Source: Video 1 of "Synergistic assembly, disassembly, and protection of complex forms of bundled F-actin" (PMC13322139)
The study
The authors use purified proteins, and separately Drosophila bristles, to study actin filaments bundled by fascin, espin or both, and how these respond to the actin regulators Mical (a redox enzyme that oxidises actin filaments using NADPH) and cofilin.

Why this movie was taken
It is part of the test of Mical on different bundle types. There are no cells: this is time-lapse TIRF microscopy of purified actin (1 µM, 20% Alexa488-labelled, shown in yellow) in a flow chamber. Only actin is visible. Three panels, left to right: 0.2 µM fascin; 0.2 µM espin; 0.1 µM fascin + 0.1 µM espin. All received 5 nM Mical + 100 µM NADPH. Recording began about 60 s after addition, a delay included in the printed clock, which runs from 60.0 to 457.5 s; frames are 2.5 s apart. Scale bars 10 µm. White, blue and cyan arrowheads were added by the authors to point out places on bundles and are not signal.

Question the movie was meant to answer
What, if anything, happens to the actin bundles over time after Mical/NADPH is added, and how do the three panels compare?

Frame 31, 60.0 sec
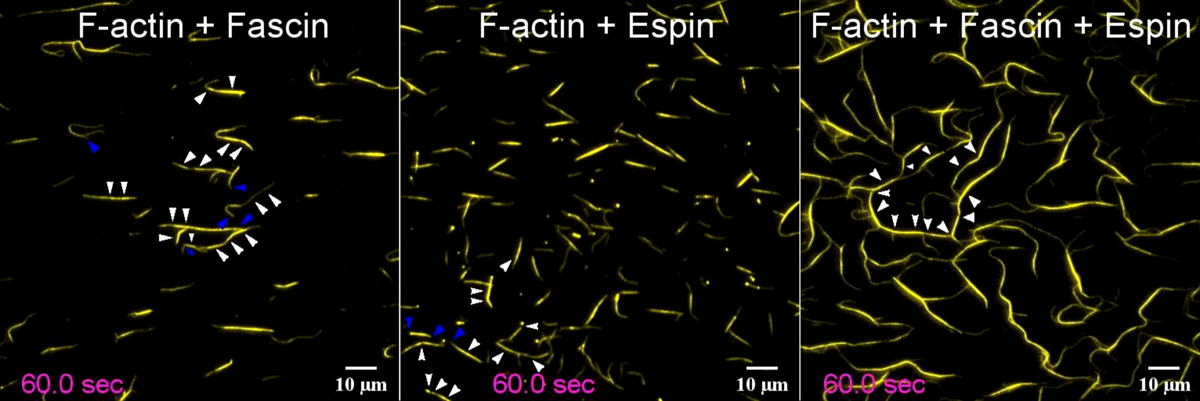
Actin subunits polymerise into polar filaments, and fascin and espin each cross-link those filaments side by side into stiff bundles like the ones that support bristles, filopodia and stereocilia. Mical attacks the filament itself: in earlier work, it uses NADPH to oxidise two methionines (Met44 and Met47) at the contact between neighbouring subunits, so filaments weaken, break and lose subunits. The experiment asks whether cross-linking by fascin, espin or both shields actin from this enzyme.

Mical has already had about a minute to act, so this is not an untreated baseline. With fascin alone, actin forms separate, mostly straight bundles, some with bright cores and faint ends where fewer filaments probably overlap. With espin alone, most pieces are shorter and are mixed with dot-like specks, perhaps fragments or small aggregates. With both cross-linkers at the same total concentration, long bundles bend, branch and join into a network, and the marked bundle around the central gap is continuous along most of its length.

The two proteins together may build longer bundles, or Mical may already have cut the single-cross-linker bundles during the unrecorded minute; one frame cannot separate these. What happens to individual marked bundles from here will be the better test.

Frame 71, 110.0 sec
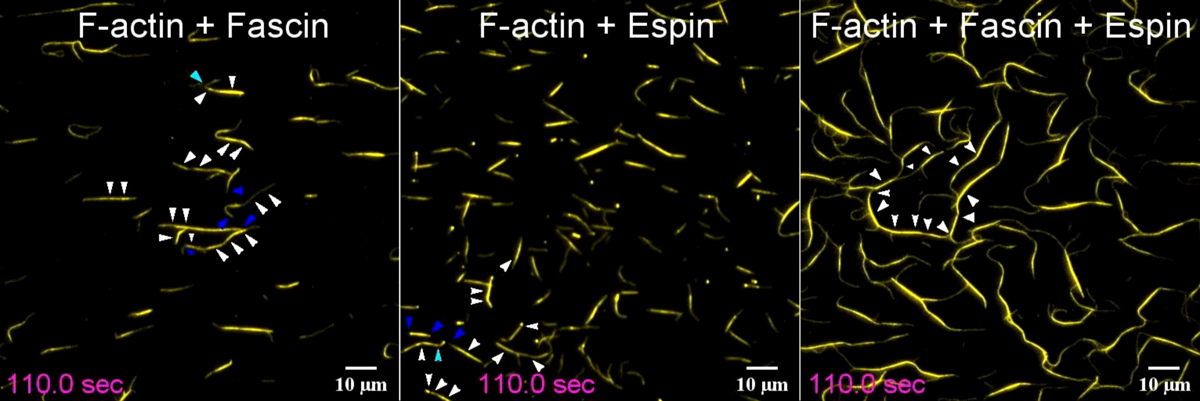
Mical is acting slowly, and most bundle shapes survive this interval. On the uppermost marked fascin bundle, the thin end that curls back over the core dims slightly but is still joined at its bend at 110 s, where the authors now place a marker. A separate dim strand beside it drifts against the bend from about 85 s; it was already apart at 60 s, so it is not a broken-off piece. Few filaments probably pass through the bend, so oxidation needs to part fewer of them there. Across their fields, fascin-bundled actin and the mixed network each lose about a tenth of their signal, while espin-bundled actin loses almost none. The thick fascin cores persist, and most espin pieces keep their length; a marked espin bundle is still joined to its small upturned end.

In the mixed network, the thick parts of the marked loop remain, but several finer strands look fainter and more splayed, perhaps from early filament loss or loosening of cross-links.

This slow pace makes heavy cutting of the single-cross-linker bundles before recording less likely; their shorter length probably reflects how they assembled.

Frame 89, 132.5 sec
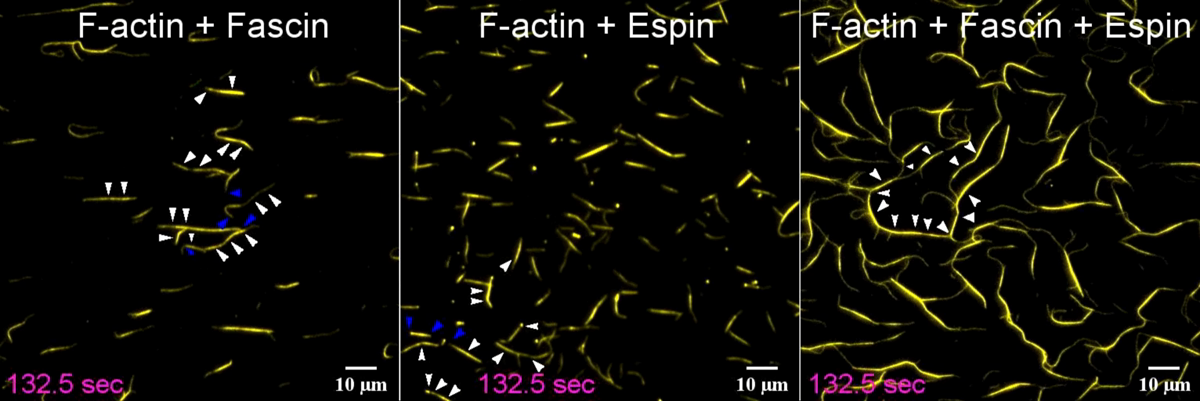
Mical-exposed bundles now break visibly, in both single-cross-linker samples. The curled end of the uppermost marked fascin bundle stays joined at its bend until 117.5 s, parts from the core by 120 s, and then drifts and turns a few micrometres away as a dim piece of nearly unchanged length. A piece that leaves intact was cut at the bend rather than worn away from its tip. Oxidised filaments probably gave way there, where the actin is thin and sharply curved, although fascin letting go could look similar. The other dim strand near this core also stands clear of it now, but it was a separate piece from the start.

With espin, the neck before the upturned end of one marked bundle fades and opens at about 120 to 122.5 s, leaving a short end piece beside the bundle. Espin cross-links therefore do not exclude breakage, though most espin bundles hold their length.

The thick fascin cores keep their length, perhaps because unbroken filaments and cross-links bridge individual breaks. The marked loop built with both cross-linkers remains continuous while its fine strands bend and shift, so some of the splaying I noted earlier may be thermal motion.

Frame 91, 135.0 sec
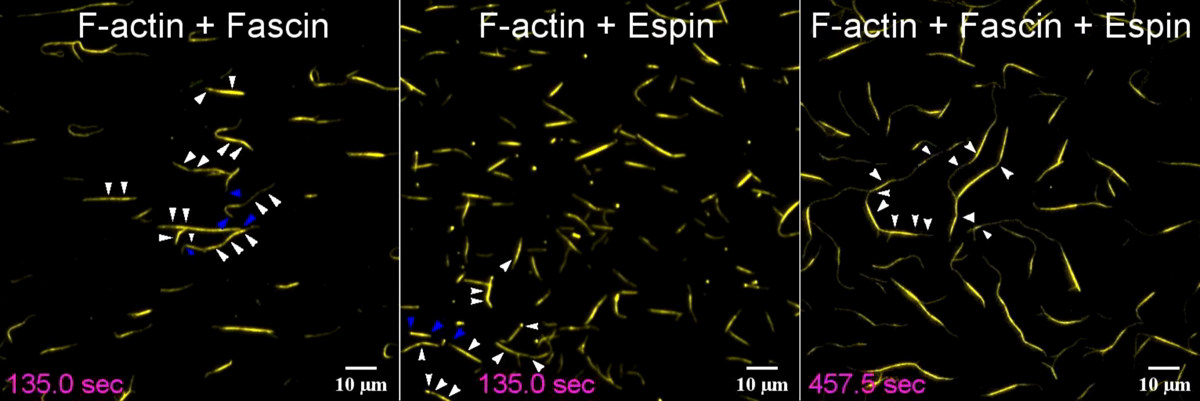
Fascin and espin together have not made actin immune to Mical. The mixed panel's own clock jumps to 457.5 s while the other two read 135.0 s, so its change represents about 325 s of unseen disassembly, not a sudden collapse. The marked loop has opened at its lower corner: one arm now tapers to a faint end a few micrometres short of the other, and the link to the neighbouring bundle is gone. Many fine strands and junctions have vanished or dimmed, while the thickest segments persist, thinner and isolated.

Oxidised filaments probably broke and lost subunits, with thin connections failing first and cores eroding as filaments dropped out. Bleaching could add to the general dimming, but would not open local gaps beside bright bundles.

The fascin and espin bundles show no clear change over their 2.5 s. Because the clocks no longer match, the panels cannot be used here to rank resistance to Mical.

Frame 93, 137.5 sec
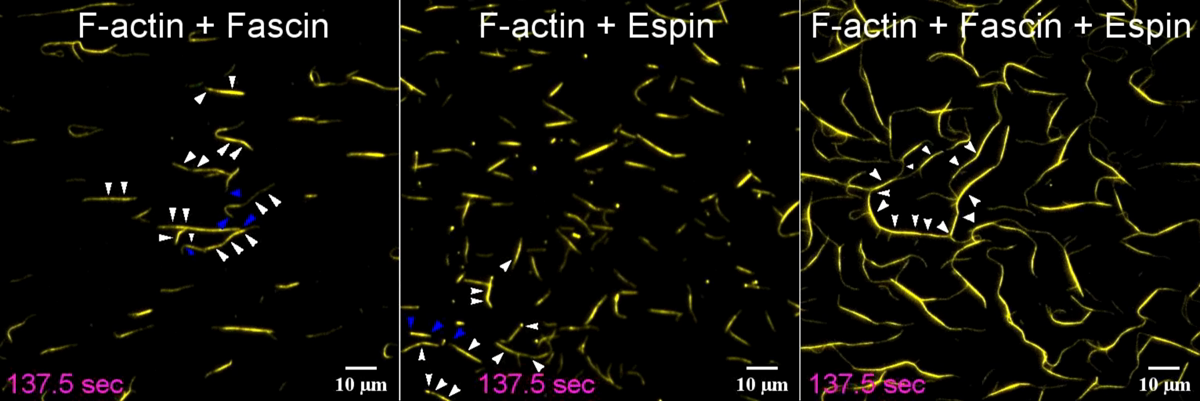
Actin in the mixed network has not reassembled. Its panel's clock has returned from 457.5 to 137.5 s, so the previous frame was a late one shown out of sequence. At 137.5 s the marked loop is still bright along its lower arm and joined at the corner to the neighbouring bundle, with many fine side branches attached. The break at that corner and most of the strand loss therefore came later, during the following 320 s of Mical exposure. The upper arm, a thinner strand, already has a narrow gap or very dim point, in keeping with weak stretches failing first.

With the clocks matched again, the panels can be compared, but only cautiously: fascin and espin bundles show no clear change over 2.5 s, and the mixed bundles began longer and more connected. Their continuity now may reflect slower oxidation, or simply more filaments and cross-links to bridge each break.

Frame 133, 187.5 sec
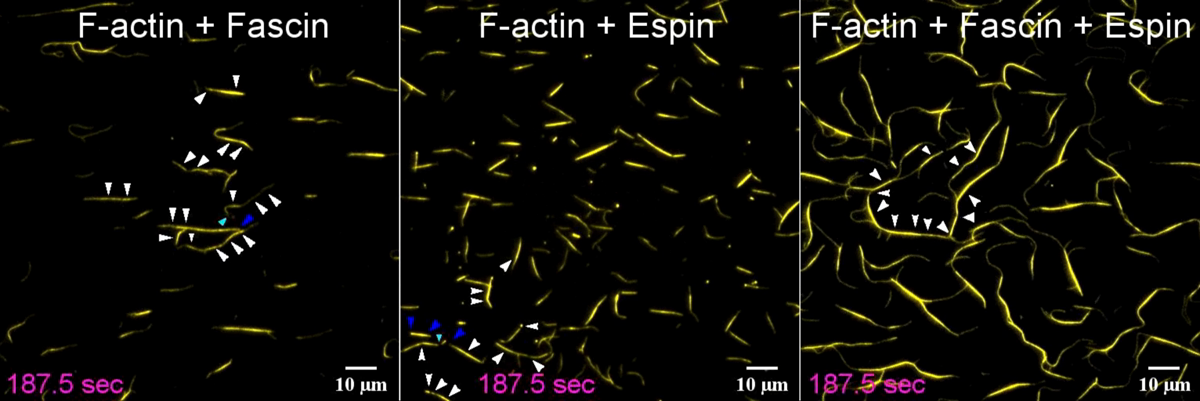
Mical-treated actin in the mixed network is now losing attachments at its thinnest strands, while thick bundles hold. A fine bridge runs from the bundle above to the short bundle beside the loop's upper arm; it parts at about 172.5 s and leaves a loose tail. At about the same time, a fine strand that arched into the loop from its neighbouring arm separates at its base and lies free inside the loop. Oxidised filaments probably snapped at these places, although cross-linkers letting go would also release them. The thick loop stays continuous and joined at its corner, and the upper arm's narrow gap persists.

With fascin, faint strands dim and the field loses roughly a further fifth of its signal, but the bright cores keep their length. At the marked curled strand above the central bundle, a tiny piece parts from the tip at about 185 s. The newly marked espin site is the short end piece already cut from its bundle; it stays in place, and most other espin pieces keep their length.

A short, bright rod appears beside the loop by 145 s and swivels through more than a right angle while staying close by, probably held loosely by cross-links. No parent bundle visibly releases it, so it may have drifted in.

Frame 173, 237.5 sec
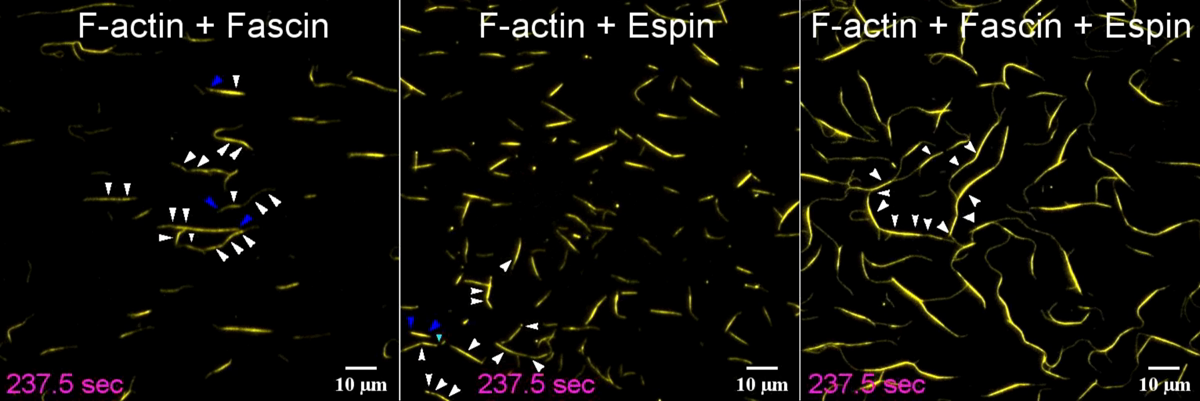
Mical's damage to fascin-bundled actin now cuts a whole bundle in two. The hairpin-shaped bundle off to one side of the marked group still joins its long straight arm at about 200 s; the joint opens between 202.5 and 207.5 s, and the freed arm slides and bends beside the remaining hook. Both halves stay visible, so this is a real break, whether filaments snapped or fascin let go. The curled strand above the central bundle, shortened at its tip, swings outward and straightens by about 222.5 s. A dark space already separated that tip from the bundle at 60 s, so no visible link was lost. The dim strand beside the uppermost bundle stays in view, detached from the core.

In the mixed network, the free strand inside the loop shrinks from about 9 to 5 µm, probably as oxidised filaments shed subunits from their ends. The thick link between the arched bundle beyond the corner and the small branched piece thins to a fine thread by about 227.5 s, and the last stretch of the loop's lower arm also thins. The thick arms remain.

Most espin pieces change little. Thickness and connectivity still differ between panels, so this endurance does not show that cross-linkers block Mical.

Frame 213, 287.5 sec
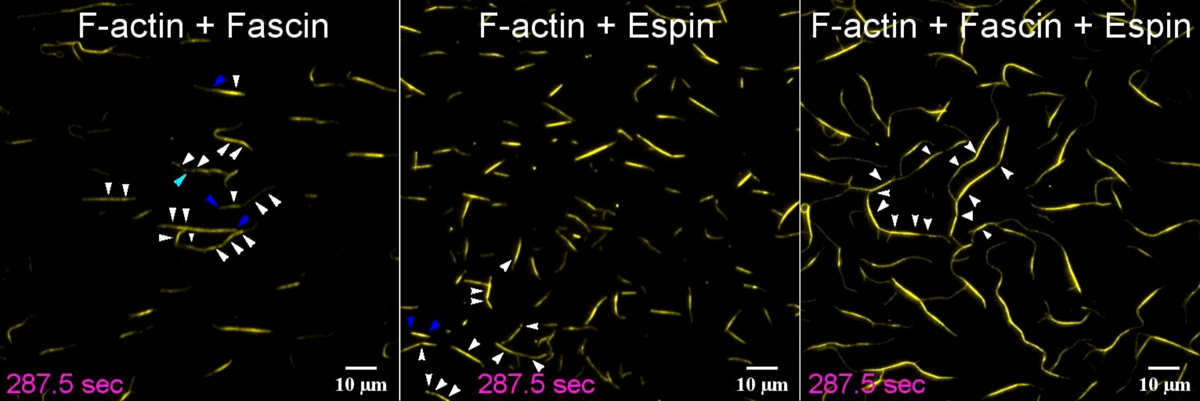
Mical continues to erode the actin, and the loop's corner in the mixed network is now nearly undone. The last stretch of the lower arm is much thinner and dimmer than the core beside it, and from about 255 s it ends in a separate, down-curled tip lying against its neighbour; the authors drop their corner marker at 260 s. Few filaments, or only side contact, probably still hold it there. The out-of-sequence late frame showed this place open. The neighbour keeps its own fine thread to the small branched piece. The freed strand inside the loop breaks into faint specks and almost disappears by 287.5 s, probably by losing subunits, although small pieces could also leave the TIRF layer. The thick arms keep their length and the upper arm's gap persists.

In fascin, the newly marked thin stretch of one bundle dims to about half without a clear break, and the dim strand near the uppermost bundle swings back in line with the core by 282.5 s. In espin, the cut end piece shrinks, then floats away at about 277.5 s.

The brightest espin bundles keep over nine tenths of their signal here, so bleaching is probably small if illumination was equal, and the stronger dimming elsewhere is mostly actin loss.

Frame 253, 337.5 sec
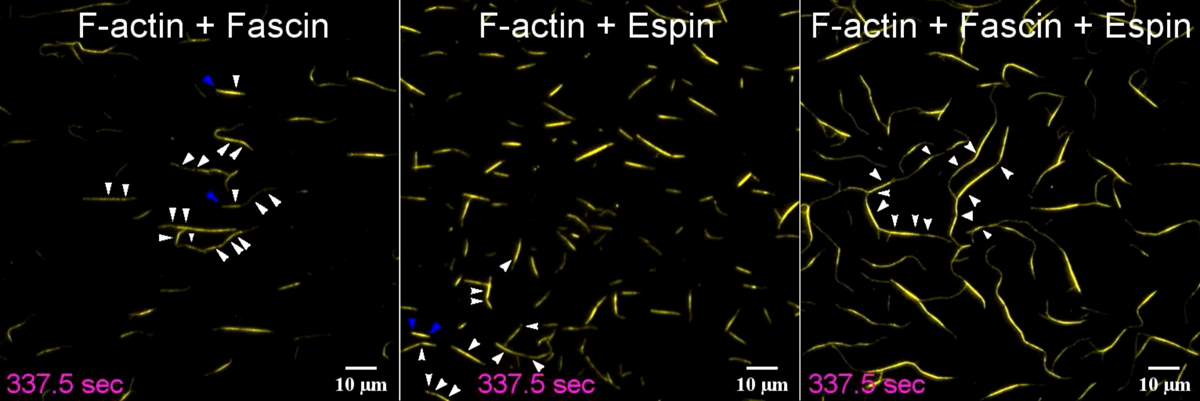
Mical-oxidised actin is failing at thin attachments in two of the samples. On the uppermost marked fascin bundle, the dim strand that came back in line with the core still meets it at 295 s, then parts by 297.5 to 300 s. A piece about 2 µm long separates between them and swings beside the strand, while the core keeps its length. The sudden parting and pivoting favour a severed link over even bleaching, although fascin letting go could also free it; the strand may only have touched the core again, since it had stood apart before. The fork at the end of the central bundle keeps its thin tail, and the strand curving off the short bundle above it dims but persists.

In the mixed network, the fine thread from the arched bundle beyond the loop's corner to the small branched piece opens at about 297.5 to 312.5 s, leaving a short stub. The short bundle beside the loop's upper arm loses its lower attachment by about 332.5 s, and its end bends away. The lower arm's tip still rests against the corner, with a narrow dark space at some moments, so contact there is slight.

Most espin pieces keep their length.

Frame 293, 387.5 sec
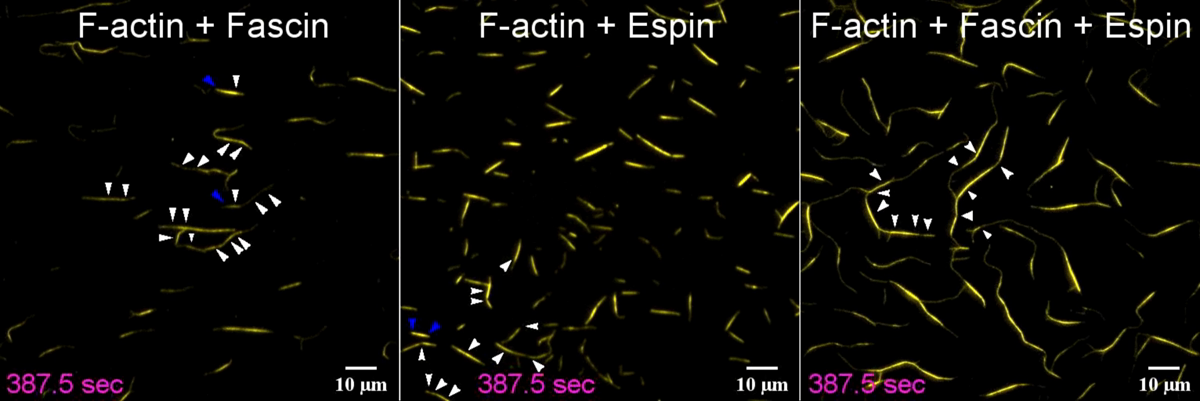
Mical's damage has now fully opened the weak corner of the mixed loop, where the lower arm was held by few filaments. Its thin last stretch curls away from the neighbouring bundle at 345 s, swings back to touch it at about 350 to 352.5 s, then shortens and leaves a lasting gap by 355 to 357.5 s. The neighbour itself keeps its fine thread to the small branched piece below, which folds and changes shape from about 372.5 s without coming loose.

The arm's free tip draws back by roughly 2 µm between about 372.5 and 387.5 s, leaving a gap of nearly 5 µm, while the thick core behind it stays bright. That fits loss of the last contact followed by erosion, probably as oxidised filaments shed subunits from newly exposed ends; swinging out of the TIRF layer explains this steady retreat less well. Cross-linking by both proteins therefore delays failure at thin links at most, and does not prevent it.

The freed end of the short bundle beside the upper arm also shortens. The fascin cores persist as faint strands dim further, and most espin pieces keep their length. Their initial thickness and connectivity still limit any ranking.

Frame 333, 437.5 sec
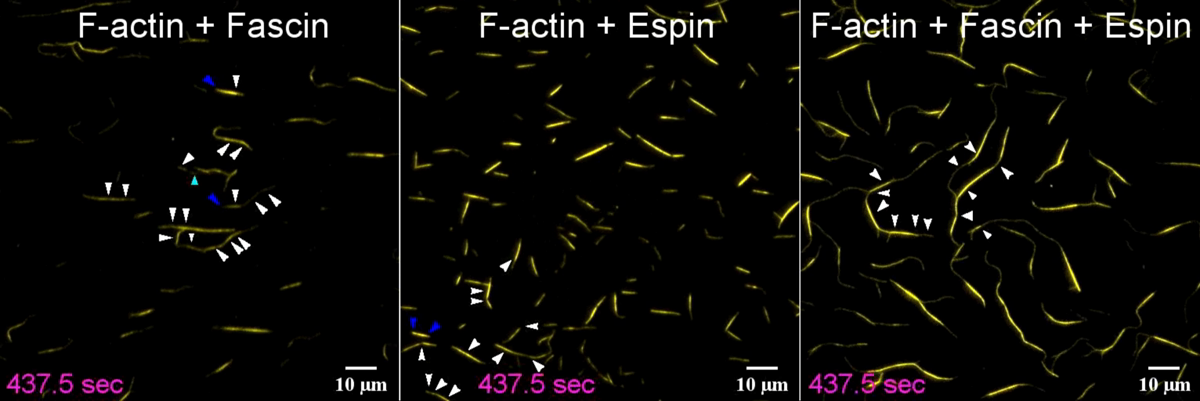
Mical-oxidised actin gives way at another thin stretch in the fascin sample. On the bundle between the uppermost and central marked ones, a dim tail still meets its brighter core at 420 s, though the joining stretch is very faint. By about 427.5 s a gap separates them, and by 437.5 s the tail has bent to a new angle while the core keeps its place and most of its length. This sequence of thinning, parting and then pivoting fits the loss of the last few bridging filaments better than bleaching, although fascin letting go could also release the tail. The freed strand stays nearby, so a faint tether may remain.

In the mixed network, the cut arm's tip dims but recedes little further, so the earlier retreat has slowed, perhaps because erosion has reached the thicker core. The opening there persists without rejoining. Most espin pieces keep their length, which shows endurance but not necessarily less oxidation.

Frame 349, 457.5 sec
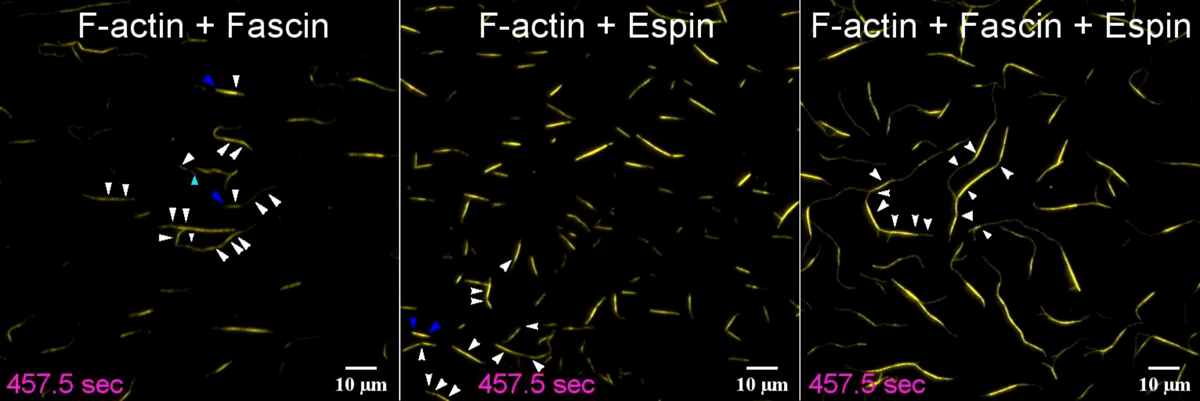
Mical-treated actin is still failing at thin links as the recording closes. In the mixed network, the neighbour of the loop's lower arm keeps a fine, curved thread to the small branched piece until about 445 s. By 447.5 s the thread has parted and the end left on the neighbour hangs as a short, straight stub, as expected once a bent strand is released; it does not regrow. Its few oxidised filaments probably snapped, though cross-linkers letting go could also free it. The lower arm's tip barely moves, so its erosion remains slow. This panel now matches the out-of-sequence frame, confirming that it was the endpoint.

Fascin cores and most espin pieces show no clear change over these 20 s. Across the movie, bundles made with either or both cross-linkers outlast their thin links for more than six minutes. The mixed field still holds the most actin, but from a much larger start: it keeps only about a third of its 60 s signal, close to fascin's two fifths and below espin's three fifths. Its thick marked loop was opened later than the marked thin ends in the other panels, but the start also differed in thickness, so I cannot separate slower oxidation from structural redundancy.

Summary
Fascin and espin cross-link actin filaments into bundles. In earlier work, Mical oxidised filament subunits at Met44 and Met47 using NADPH, so filaments broke and lost actin, at up to 84 subunits per second [PMC5736627]. Here, already at 60 s, each single cross-linker held actin in short, mostly separate bundles, while both together held long, bent, joined ones. Loss was gradual and began at thin places. With fascin, a curled end broke away at 120 s, a hairpin-shaped bundle split at about 205 s, and strands parted from cores at about 300 and 425 s; thick cores lasted. With espin, the end of one bundle was cut at about 122 s and later floated off, while most bundles kept much of their length. The mixed network lost fine attachments from about 172 s, a link beyond the corner by 312.5 s, the loop's thin corner at about 355 s and another link at 447.5 s. Its thick segments survived. Oxidation probably drove these losses, though cross-linker unbinding may contribute.

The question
The movie answers partly. No bundle type was dismantled within 457.5 s, but all were damaged. From 60 to 457.5 s, total actin signal fell by about 61% with fascin, 37% with espin and 65% with both. Places that began equally bright tell a similar story: the brightest kept about 57% with fascin, 85% with espin and 68% with both, while the thinnest mixed strands were almost wholly lost. If illumination was equal, the espin result limits bleaching to about 15%. In this field, using both cross-linkers therefore gave no evident proportional protection over espin, although the most actin remained and the thick loop opened later than the marked thin ends elsewhere. In the authors' companion cofilin movie, mixed bundles did lose least, about 20% against 47 to 48% by 357.5 s. Starting architecture differed, each panel is one field and enzyme-free controls are absent, so slower Mical damage in mixed bundles is neither shown nor excluded. The mixed panel at the nominal 135.0 s is the 457.5 s endpoint and must be excluded.

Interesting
First, the same total cross-linker yields longer connected structures when fascin and espin are mixed. At 60 s the ten longest averaged about 41 µm here against 20 (fascin) and 15 (espin), and mixed was also longest in both companion movies. Fascin or espin alone varied widely between movies, so I am confident of the direction, not the size or cause. Filming assembly without enzymes, across ratios, would test it.

Second, once cut loose, a fine mixed strand shrank from about 9 to 5 µm in 50 s and soon vanished, while similar attached strands lasted longer. Newly made ends may be where oxidised actin is lost fastest. Leaving the TIRF layer is an alternative; my confidence is moderate. Capping filament ends would test it.

Third, compact specks beside espin bundles fell from about nine to one by 387.5 s while bundles persisted. Small filament clusters may be more vulnerable to Mical, but drift could explain this. My confidence is low; counting specks against a catalytically dead Mical control would help.

